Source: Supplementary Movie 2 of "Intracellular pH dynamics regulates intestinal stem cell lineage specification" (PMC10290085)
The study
The authors grow 3D organoids from mouse small intestine (duodenum) in Matrigel. They measure pH inside the cells, block the proton exporter NHE1 with the drug EIPA or by inducible CRISPR, and test what this does to organoid growth and to the cell types formed.

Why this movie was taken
It is the untreated control (growth medium with DMSO vehicle) for a companion movie of an EIPA-treated organoid. The organoid is Lgr5DTR-GFP, in which GFP marks Lgr5+ intestinal stem cells. Left: bright field. Right: GFP, shown in grey. Filming began immediately after seeding (day 0). Spinning disk confocal, 40X, Z-stacks of 2 µm sections, one time point every 3 h; 25 frames, printed clock 0 to 72 hr. Scale bar 20 µm. The authors note GFP photobleaching in the control, so brightness over time is not a reliable measure of GFP amount.

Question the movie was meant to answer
How do the shape of a control organoid and the position of its Lgr5-GFP cells change, if at all, during the first three days of culture?

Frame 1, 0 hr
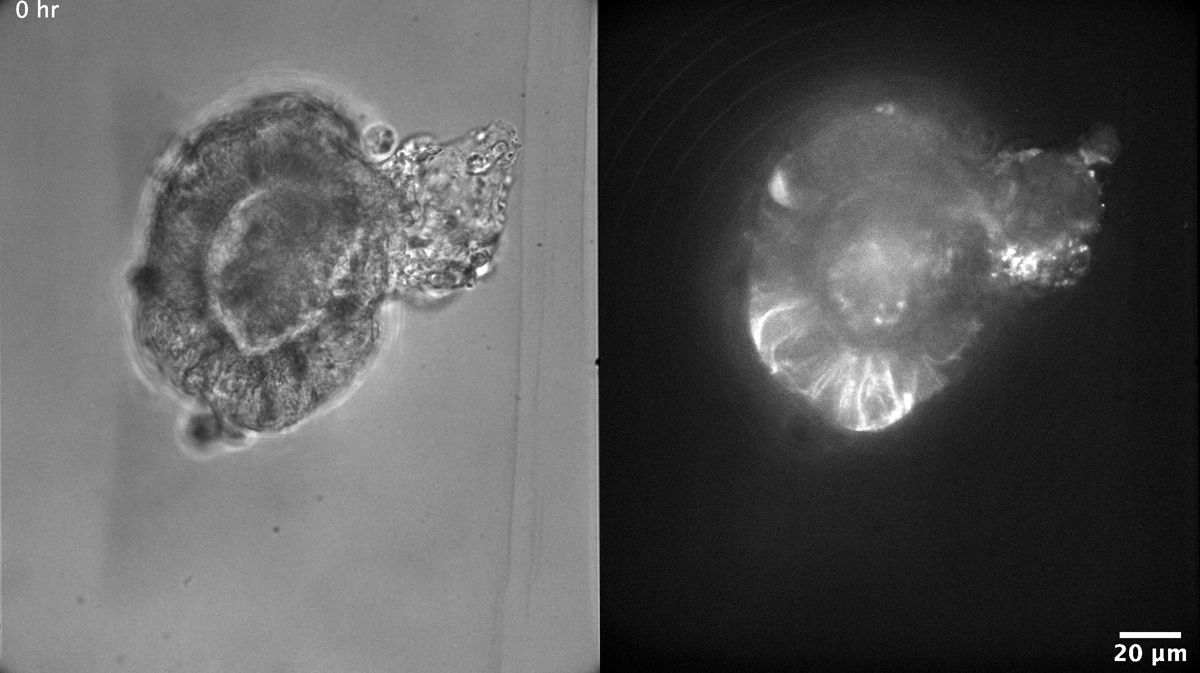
An intestinal organoid is a closed, single-layered epithelium whose apical faces enclose a lumen and whose basal faces meet the Matrigel. In the intestine, Lgr5+ stem cells sit at the crypt base, wedged between Paneth cells that supply Wnt and Notch signals. Their daughters differentiate as they move away, so in organoids the budding crypts hold the stem cells and the villus-like region between them holds mostly differentiated cells. NHE1 exports protons and raises intracellular pH; the study asks whether that pH affects growth and cell fate, and this vehicle-treated organoid shows the course with NHE1 uninhibited.

Just after seeding, the organoid is a compact ovoid, roughly 85 by 110 µm, with a thick columnar wall around one lumen and no distinct bud. It is already polarised in cell identity: slender, wall-spanning Lgr5-GFP cells cluster at one pole, and a second, smaller group lies on the adjoining flank beyond a dimmer stretch of wall. GFP outlines these cells, as expected if the reporter is a membrane-anchored DTR-GFP fusion. One brighter cell further along the flank is filled rather than outlined, so it may be another type. The dark, broader cells between the outlines are probably Paneth cells, though no marker confirms it. The pole therefore resembles a crypt base before outgrowth. The granular clump attached opposite is probably dying or shed cells, and its speckled signal, like that in the lumen, is likely autofluorescence rather than Lgr5 expression.

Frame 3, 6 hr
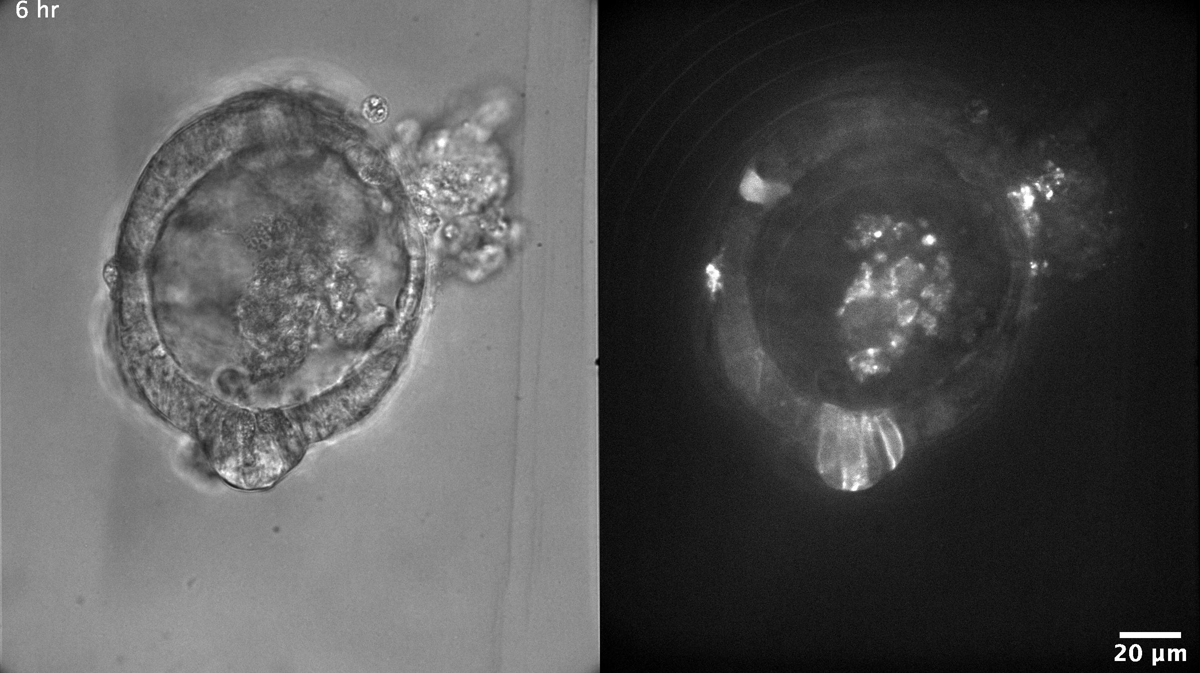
The organoid is inflating while its stem-cell pole starts to form a crypt. Its lumen widens from about 55 to 85 µm across and the surrounding wall thins to roughly half, so the flank epithelium is stretching rather than just adding cells. The likely driver is ion secretion with water following osmotically, which needs a sealed epithelium; the wall now looks continuous beside the debris clump.

The Lgr5-GFP patch at the pole does not flatten. Its cells stay tall and bulge basally as a bud about 30 µm wide, already outlined at 3 hr and sharply necked by 6 hr. In other organoids, actomyosin-driven apical constriction in the crypt and fluid forces from the lumen together shape the bud (PMC11999871); that is probable here.

The smaller flank group of GFP-outlined cells fades to one faint cell by 6 hr, through differentiation, bleaching or a focus shift. The isolated cell further along the flank is filled and flask-shaped, tapering toward the lumen, so it may be another type, perhaps enteroendocrine.

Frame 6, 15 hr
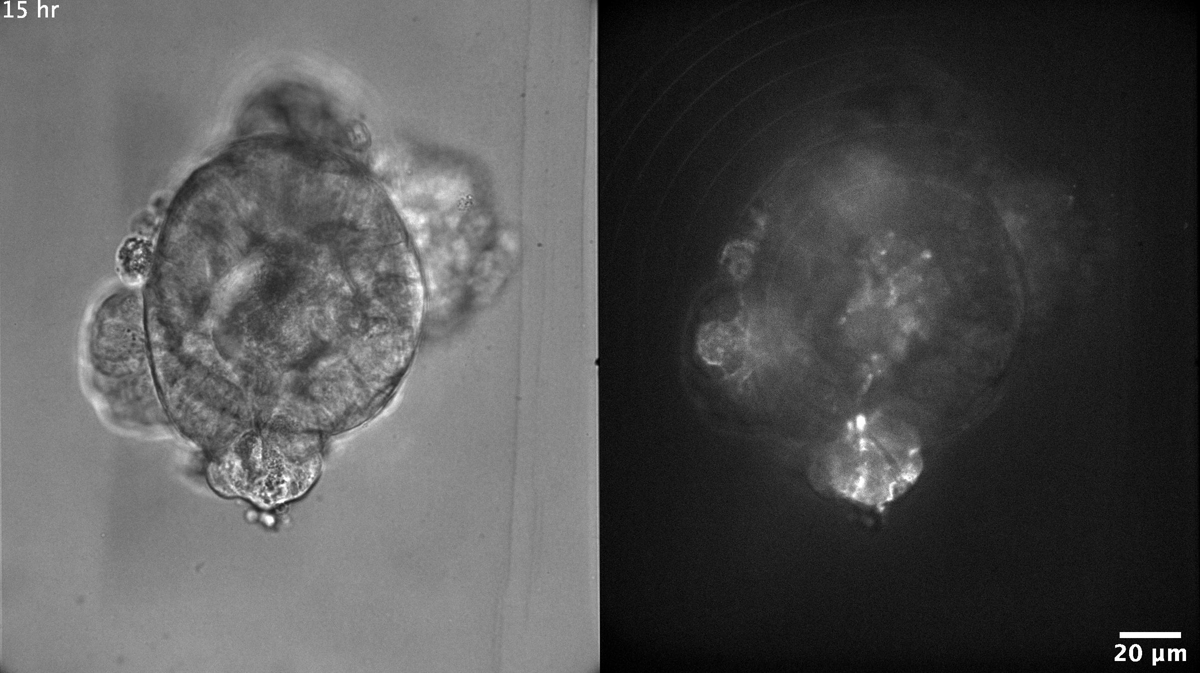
The organoid is going from one crypt to several, while the first Lgr5-GFP domain stays in its bud. That bud widens from about 30 to 38 µm, and the GFP-outlined cells remain confined beyond its neck. Coarse granules now visible among them suggest Paneth cells, though focus contributes. Two more bulges, indistinct at 12 hr, stand out by 15 hr on the flank and opposite the first bud. The flank bulge contains fine GFP outlines and lies close to where a small Lgr5+ group stood at 0 to 6 hr, so it may descend from that group, which left the section or dimmed at 9 to 12 hr; new Lgr5 expression is the alternative. The opposite bulge shows no clear GFP here.

Inflation has stopped: by 12 hr the lumen is about 65 µm across and the wall looks thicker. In other organoids, enterocytes drive lumen volume changes, and shrinkage at the onset of morphogenesis is required for crypt budding (PMC11999871), which is plausible here. A focus shift also contributes, since by 15 hr the inner wall is indistinct, so full collapse is not shown. The flask-shaped cell's disappearance is likewise uninformative.

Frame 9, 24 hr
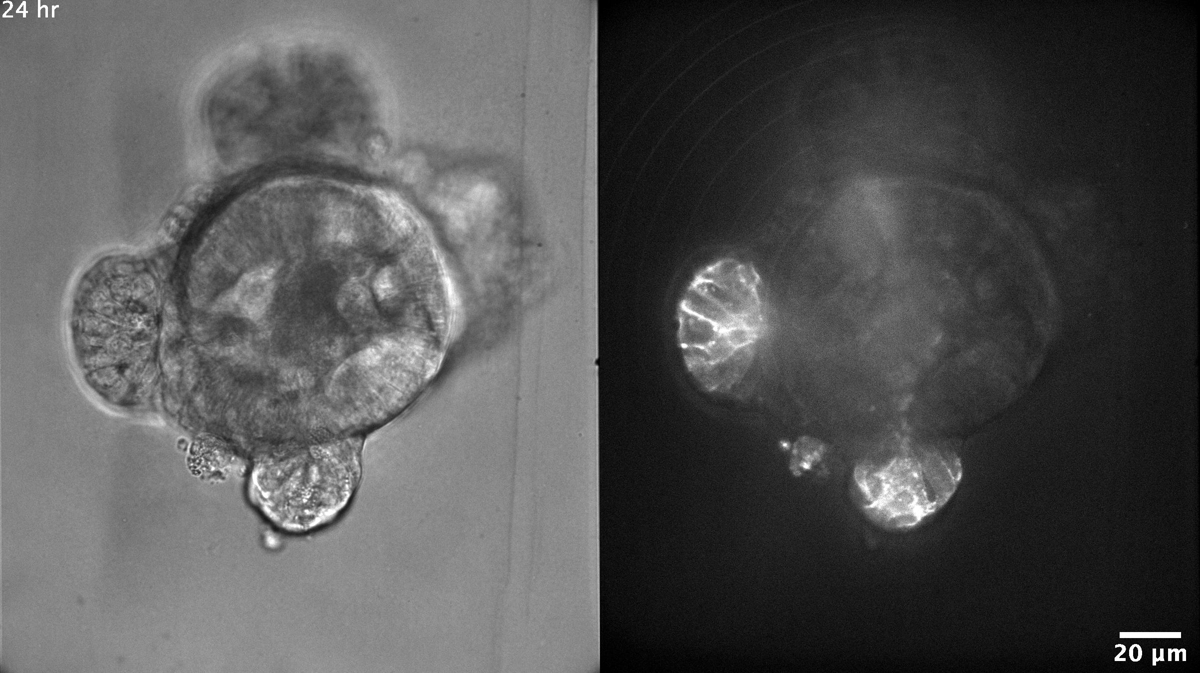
The organoid now has two established Lgr5+ crypt domains, and growth has shifted to the newer buds. The flank bud extends from about 24 to 31 µm beyond the body and fills with GFP-outlined cells, confirming the second stem-cell group. Its cells form a fan, with broad bases and narrow apices converging on the neck, which fits apical constriction. The outlines appear gradually and sharpen most by 24 hr. Division and Lgr5 activation could both contribute, but so does a focus shift, so I cannot count new stem cells. GFP-poor cells between them are Paneth candidates.

The first bud stays about 37 µm wide, with GFP still confined beyond its neck. The opposite bulge roughly doubles its protrusion, to about 40 µm, but is too defocused to judge for GFP. The body remains about 90 µm across without clear GFP-outlined cells, so growth is concentrated in the buds rather than in renewed inflation. Granular clumps outside the wall are probably shed, dying cells.

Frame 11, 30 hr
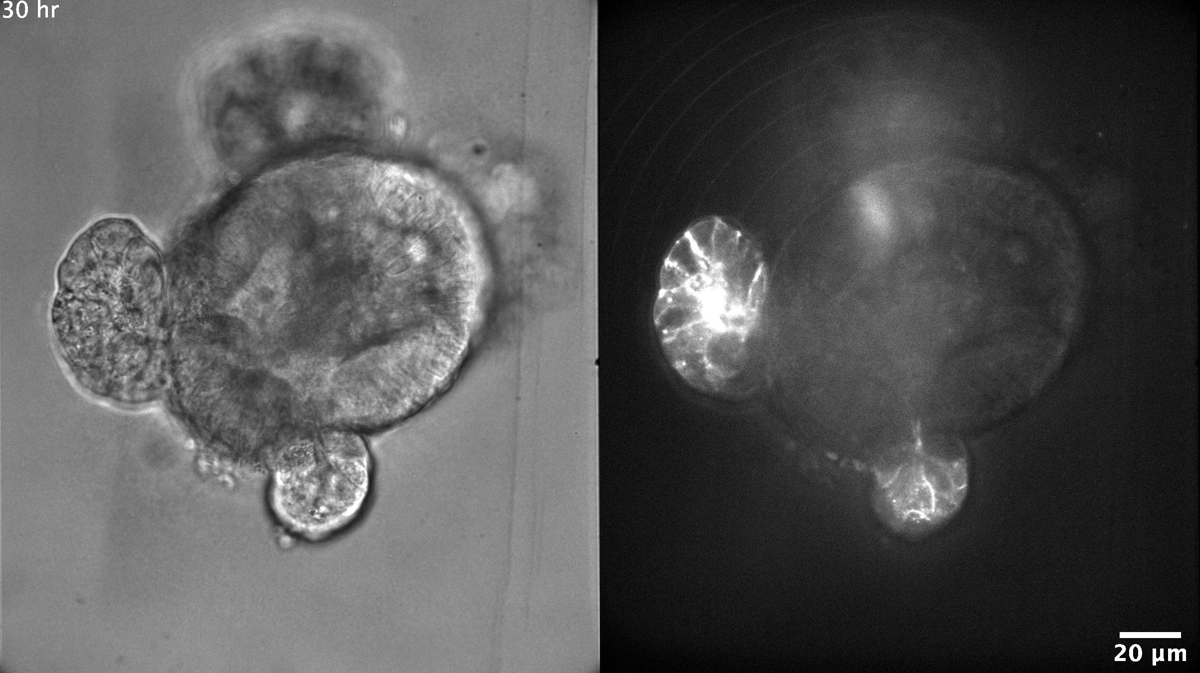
The flank bud is maturing from a shallow dome into a rounded crypt, and its Lgr5+ domain grows with it. The bud now extends about 37 µm from the body (31 µm before), and the GFP-outlined region lengthens from about 45 to 57 µm. Its cells were a fan pointing at the neck; they now radiate from a bright centre inside the bud, with some on the neck side too. Their apices probably meet there around a narrow crypt lumen, though a different section through the bud could add to this. Division is the likely source of the growth, but I see no clear mitosis. Large GFP-poor cells remain interspersed, again Paneth candidates.

The first bud does not enlarge, but looks rounder and more sharply necked; its GFP dip at 27 hr is defocus. The body widens from about 94 to 107 µm without obvious wall thinning, so growth is no longer limited to the buds. Diffuse glow over the opposite bulge is rising and hints at out-of-plane Lgr5+ cells, unconfirmed. A separate, compact GFP glow sharpens over the body near that bulge at 27 hr, so a bright cell, perhaps the filled one last seen at 9 to 12 hr, lies above or below the section.

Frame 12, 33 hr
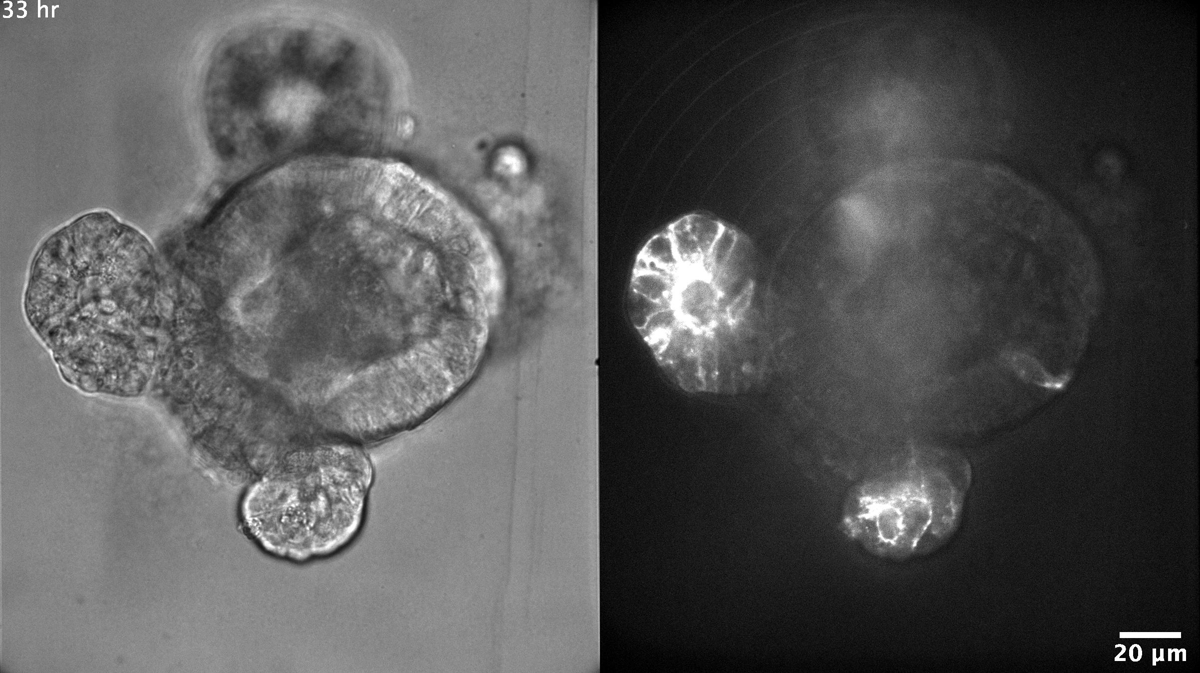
The flank bud is now organised as a hollow crypt. Its Lgr5+ cells form a rosette around a GFP-lined, dim centre about 12 µm across, where there was only a bright core at 30 hr. Membrane GFP is probably strong there because many narrow apices converge on a small lumen, which supports the earlier inference; a rounded dividing cell at the apical surface is an alternative. The bud extends further, from about 37 to 43 µm.

The first bud, static since about 15 hr, has started to enlarge, from about 33 to 43 µm wide, bulging to one side, though a tilt could contribute. Brighter GFP outlines surround large cells inside it and still stop near the neck.

The body's inner wall is sharp again, showing tall columnar epithelium around an open lumen, so the lumen never emptied for good. One slender GFP-bright cell appears in that wall, far from both GFP domains. Refocusing could have revealed it, and its shape recalls the earlier flask-shaped cell, so it is not evidence of a new stem cell.

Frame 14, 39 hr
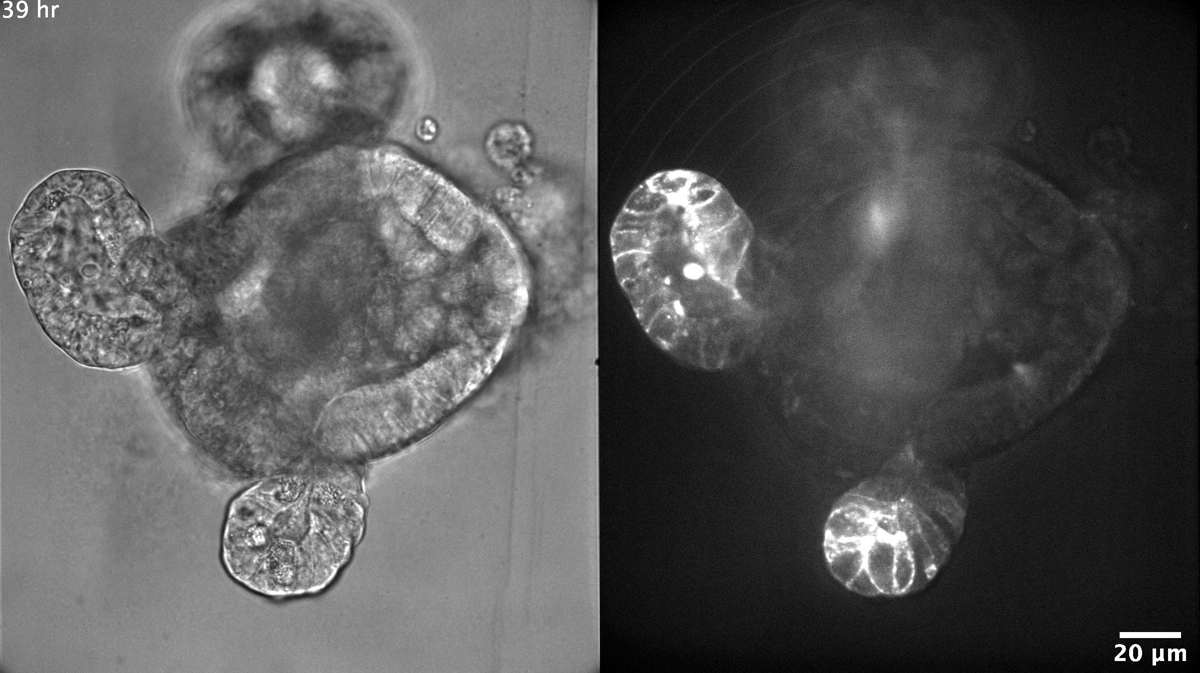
The flank crypt is opening its central lumen while keeping Lgr5+ cells in its wall. The dim centre widens slightly by 36 hr, and by 39 hr it is an elongated cavity about 15–20 µm across that appears to reach toward the neck, supporting the lumen reading over a dividing cell. The bright ring of crowded apices breaks up, probably as fluid spreads them apart, though a deeper section could contribute. The compact GFP-bright body in the lumen is probably a shed cell or membrane fragment. The crypt lengthens from about 60 to 67 µm, but GFP is weak at its far end from the brightest cells.

The first bud, now about 46 µm wide, has organised too: outlined cells radiate from a bright apical centre and dim toward the neck, consistent with daughters losing Lgr5. Granule clusters sit between the GFP lines, strengthening the Paneth identification. The third outgrowth, opposite, keeps pace although out of focus: it widens from about 63 to 72 µm and its pale centre from about 19 to 28 µm, so it is probably hollowing as well.

The body widens from about 106 to 119 µm without obvious wall thinning, suggesting added cells. At 36 hr the slender cell in its wall is outlined, not filled, so it may carry membrane GFP; its fading by 39 hr could be defocus.

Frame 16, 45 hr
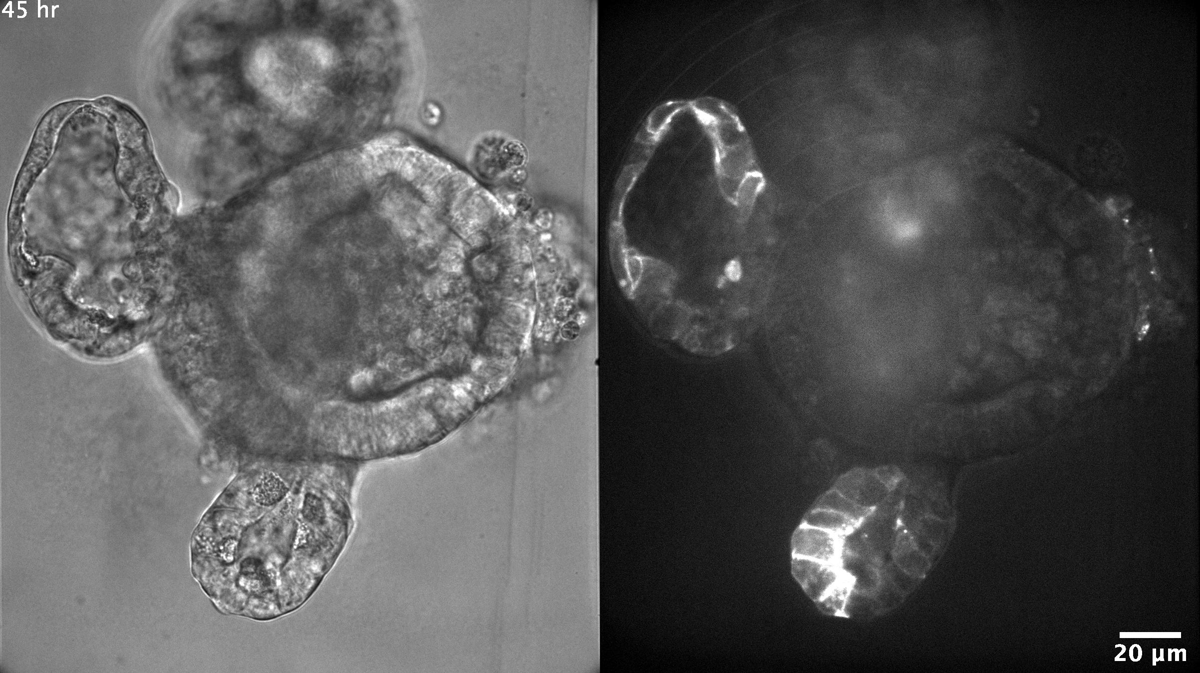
The flank crypt is inflating, and its stem-cell wall is stretching. Its lumen stays about 15-20 µm wide until 42 hr, then reaches roughly 33 by 60 µm within 3 h. The crypt lengthens from about 66 to 86 µm, so a focus shift alone cannot explain this. Outer-wall cells flatten from about 15 µm tall to 5-6 µm but keep GFP outlines, while the GFP-weak end keeps a thicker wall. Such speed favours fluid entry over division. The body stays near 120 µm wide with tall walls, so fluid was probably secreted locally or pushed through the neck. The resistance to stretch I inferred at 6 hr therefore has limits.

The first bud enlarges from about 46 to 53 µm wide and opens a slit-like lumen. Coarse granules sit toward that lumen in several wall cells, strengthening the Paneth identification. GFP becomes lopsided, bright along one wall and weak opposite, through differing Lgr5 expression or section plane.

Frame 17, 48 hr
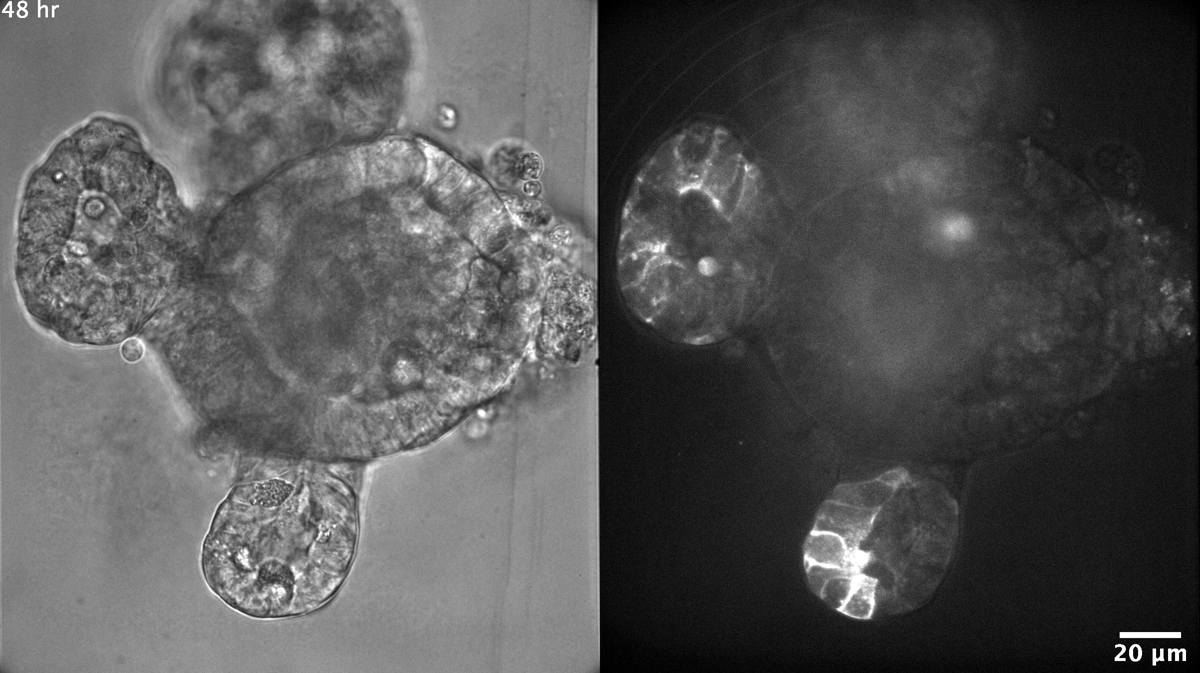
The flank crypt stops swelling and probably deflates a little, while its Lgr5+ wall again appears tall. Its length falls from about 86 to 75 µm and its sectioned outline by roughly an eighth, so some luminal fluid has probably left, by drainage through the neck, absorption or a brief leak. Its lumen seems to shrink much more, from roughly 33 by 60 to about 20 by 25 µm, and outer-end GFP cells look about 20 µm high rather than 5-6 µm. The outline shrinks too little to account for this, because the wall would have to gain area in the section within 3 h. A section nearer the crypt surface must therefore explain much of the change, and the true deflation cannot be sized. The GFP-outlined pattern survives the stretching at 45 hr, and the wall still looks continuous. Compact bodies remaining in the lumen are probably shed cells or fragments.

The first bud barely changes in size, near 51–53 µm wide. Its GFP remains lopsided, with bright apices still converging centrally, which makes a momentary focus artefact less likely. Granule-filled Paneth candidates persist near its neck and tip. The body stays near 120 µm wide without visibly swelling.

